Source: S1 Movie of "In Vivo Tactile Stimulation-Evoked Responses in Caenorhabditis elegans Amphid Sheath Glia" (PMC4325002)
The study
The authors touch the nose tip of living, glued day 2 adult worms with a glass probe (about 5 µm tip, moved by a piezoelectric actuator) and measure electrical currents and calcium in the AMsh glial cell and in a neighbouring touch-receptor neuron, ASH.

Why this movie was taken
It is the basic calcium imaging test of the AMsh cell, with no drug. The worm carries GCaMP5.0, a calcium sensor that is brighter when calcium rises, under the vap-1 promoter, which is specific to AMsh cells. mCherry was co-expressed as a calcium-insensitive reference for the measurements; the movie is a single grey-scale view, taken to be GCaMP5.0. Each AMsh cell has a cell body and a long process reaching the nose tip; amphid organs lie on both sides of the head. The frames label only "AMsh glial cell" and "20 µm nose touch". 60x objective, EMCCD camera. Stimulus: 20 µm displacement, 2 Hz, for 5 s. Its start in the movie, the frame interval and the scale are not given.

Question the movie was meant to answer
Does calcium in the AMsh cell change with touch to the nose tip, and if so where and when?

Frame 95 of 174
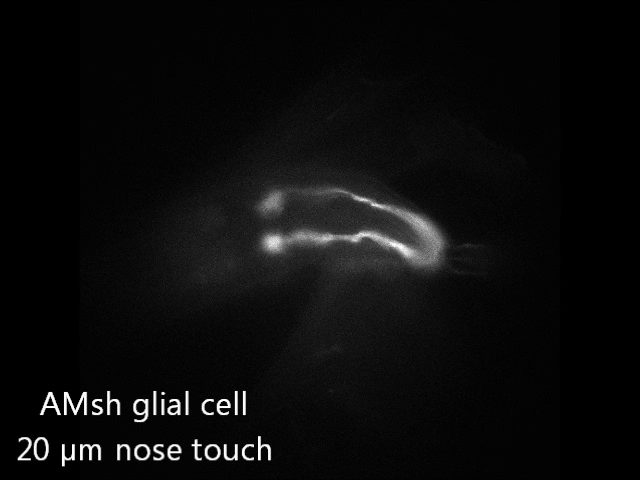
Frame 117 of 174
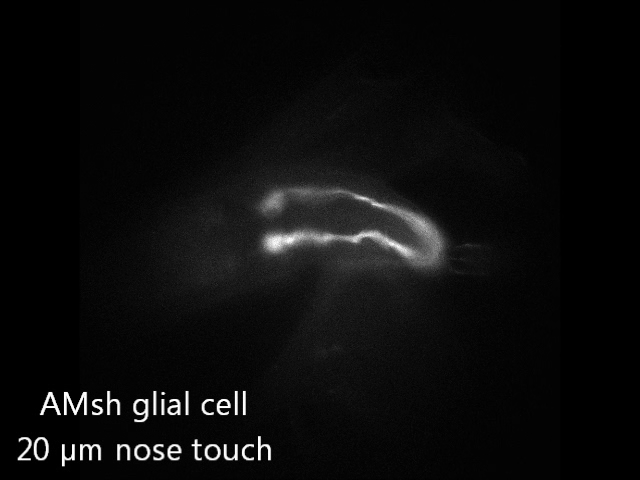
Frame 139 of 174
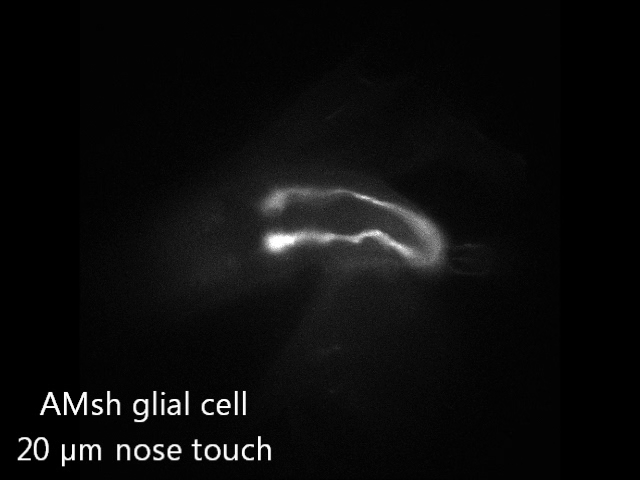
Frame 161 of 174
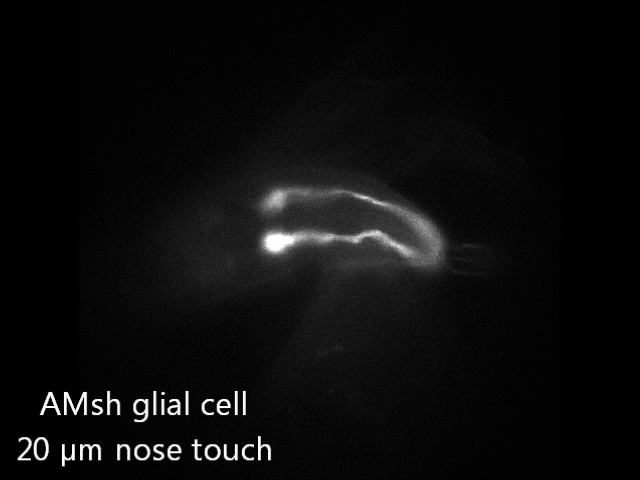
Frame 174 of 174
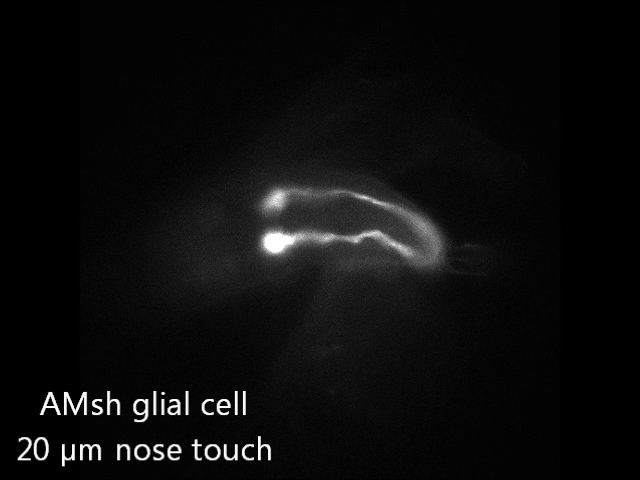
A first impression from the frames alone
The rear process and soma gain far more signal than the front loses, so the glia may keep adding calcium after the visible pushes. Seen: after the last visible displacement (about frame 77), the rear process rises to about two to two and a half times rest and then the large soma fills, while the front process loses only about a tenth to a fifth. The rear plateau stays nearly flat while the soma is still climbing. Inference: redistribution of calcium that entered at the nose should drain the front and leave a falling gradient toward the soma. A large rise in whole-cell signal with little loss at the source points to continuing entry (for example lasting depolarization with voltage-gated channels) or release from internal stores. This goes beyond the notes, which asked only whether local supply was needed at the soma. Main caveats: GCaMP is non-linear, the first soma saturates, and the front sensor could itself be near saturation and hide a true loss.

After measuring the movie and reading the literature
Glial calcium signal keeps growing after touch
In all three worm sheath glial cells whose process could be resolved, total calcium-sensor brightness kept growing after the nose pushes ended as the signal moved to the cell body, but a sensor near its limit could give this without new calcium, so the movies cannot show that calcium is still coming in.

What cannot be tested comes first: these movies hold no calibrated calcium and no block of calcium entry or stores after the pushes. They can show where light grows, not where calcium comes from.

What is seen: when the nose is pushed, the glia brighten first at the tip. The bright zone travels back along each process and later fills the cell body. Total light keeps growing after the pushes in 3 of 3 cells whose process is resolved. In S1, from frame 82 to 172, change over rest grows from 141k to about 208k in one cell and from 87k to 138k in the other, while front and tip lose about 34k and 12k. In the 10 µm movie it grows from 42k to 95k while the front falls from 20k to 15k. The second S1 soma is essentially unclipped, so clipping is not the cause. Body fluorescence and probe are steady. ASH, the neighbouring neuron, shows no such late filling.

Several results narrow the reader's account. The front loss is not small once background is removed: 35% in the front and 52% at the tip of the first cell. The processes alone stop gaining; late growth is in the soma.

The inference, that spreading calcium should visibly drain the front, does not follow. In a simple model with a steep sensor, a single 5 s load and no later entry, summed light nearly doubles while calcium is constant. The observed front slows in both S1 cells, as spreading predicts, though in the first cell the square-root law is only slightly better than a line and extrapolates to before the touch. The model also needs a generous load and diffusion rate, and does not reproduce the first cell's fading front. In that cell part of the rear ends above the nose end; the second cell shows the opposite. The model shows sufficiency, not cause.

Continuing entry is plausible on other evidence: touch current takes about 12 s to recover, and the paper itself suggests long-lasting ion flux. Later work shows that glial EGL-19 supports much of the touch response. Neither separates entry at the nose from entry during soma filling.

The source paper already plots the essential pattern from unclipped, mCherry-corrected data: process peaking near 83% and falling while the soma rises to about 165%. What is added here is only the light budget and the slowing front. I judge the observation partly confirmed, largely in the source paper, and its interpretation undecidable from these movies.

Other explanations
1. Continuing entry after the pushes (mechanical current tail and/or EGL-19) on top of spread; about 32% as main cause. FOR: touch current needs 11.91 ± 1.18 s to recover and the paper suggests 'long-lasting ion flux' (Figs 1B, 2E); egl-19 mutation and glial RNAi reduce the touch response. AGAINST: the soma is still filling about 23 images after the last push, longer than the current tail; a 17 s source and a bolus give similar model curves, so the movie cannot separate them.
2. Regenerative store release or a travelling EGL-19 wave; about 10%. FOR: sharp front, little decrement, reversed late ratio in 1 of 2 cells. AGAINST: the front slows (2 of 2) and arrival broadens, 20-80% rise 1.3 to 2.5 images (bottom) and 1.4 to 2.7 (top). I found no store experiment.
3. Motion, focus or display artefact; about 3% as main cause. The soma shifts up to 9 px at frame 60, but the later rise is gradual with the probe steady and body fluorescence flat; the published mCherry trace is nearly flat. Clipping distorts amounts in the bottom cell but not the top.

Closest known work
Nearest: PMC4325002 (source, opened). Same experiment; plots soma rise with process fall and measures the slow touch current. What is left as new is only the light budget (3 of 3 cells) and the slowing front (2 of 2 cells measured).
PMC9247319 (opened by passages): same touch; calcium rises in soma and process, reduced in egl-19 mutants and by AMsh-specific egl-19 RNAi, not in unc-2 or cca-1. In the passages read, no separation of nose entry from entry during soma filling and no store test.
PMC12231307 (opened by passages): AMsh touch calcium does not need pezo-1; no process-to-soma analysis in the passages read.
PMC12675366 (review, opened by passages): touch and odour transients need EGL-19, touch needs CLH-1; KQT-2 sets resting potential and EGL-19 entry.
PMC6401061 (search opening only): EGL-19 drives regenerative depolarization in the ASEL neuron; different cell.
PMC8844900 and PMC8813913 could not be opened.

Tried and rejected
Treating 174 frames as samples (about 42 distinct images). Soma-above-process as proof of uphill calcium (background). Constant-speed wave (front slows; margin small in the bottom cell). First bottom-cell front fit (motion-affected, redone). Small-load bolus model (a check D). Reversed gradient as a general finding (1 of 2 cells). Drift, bleaching and display jumps as the main cause.

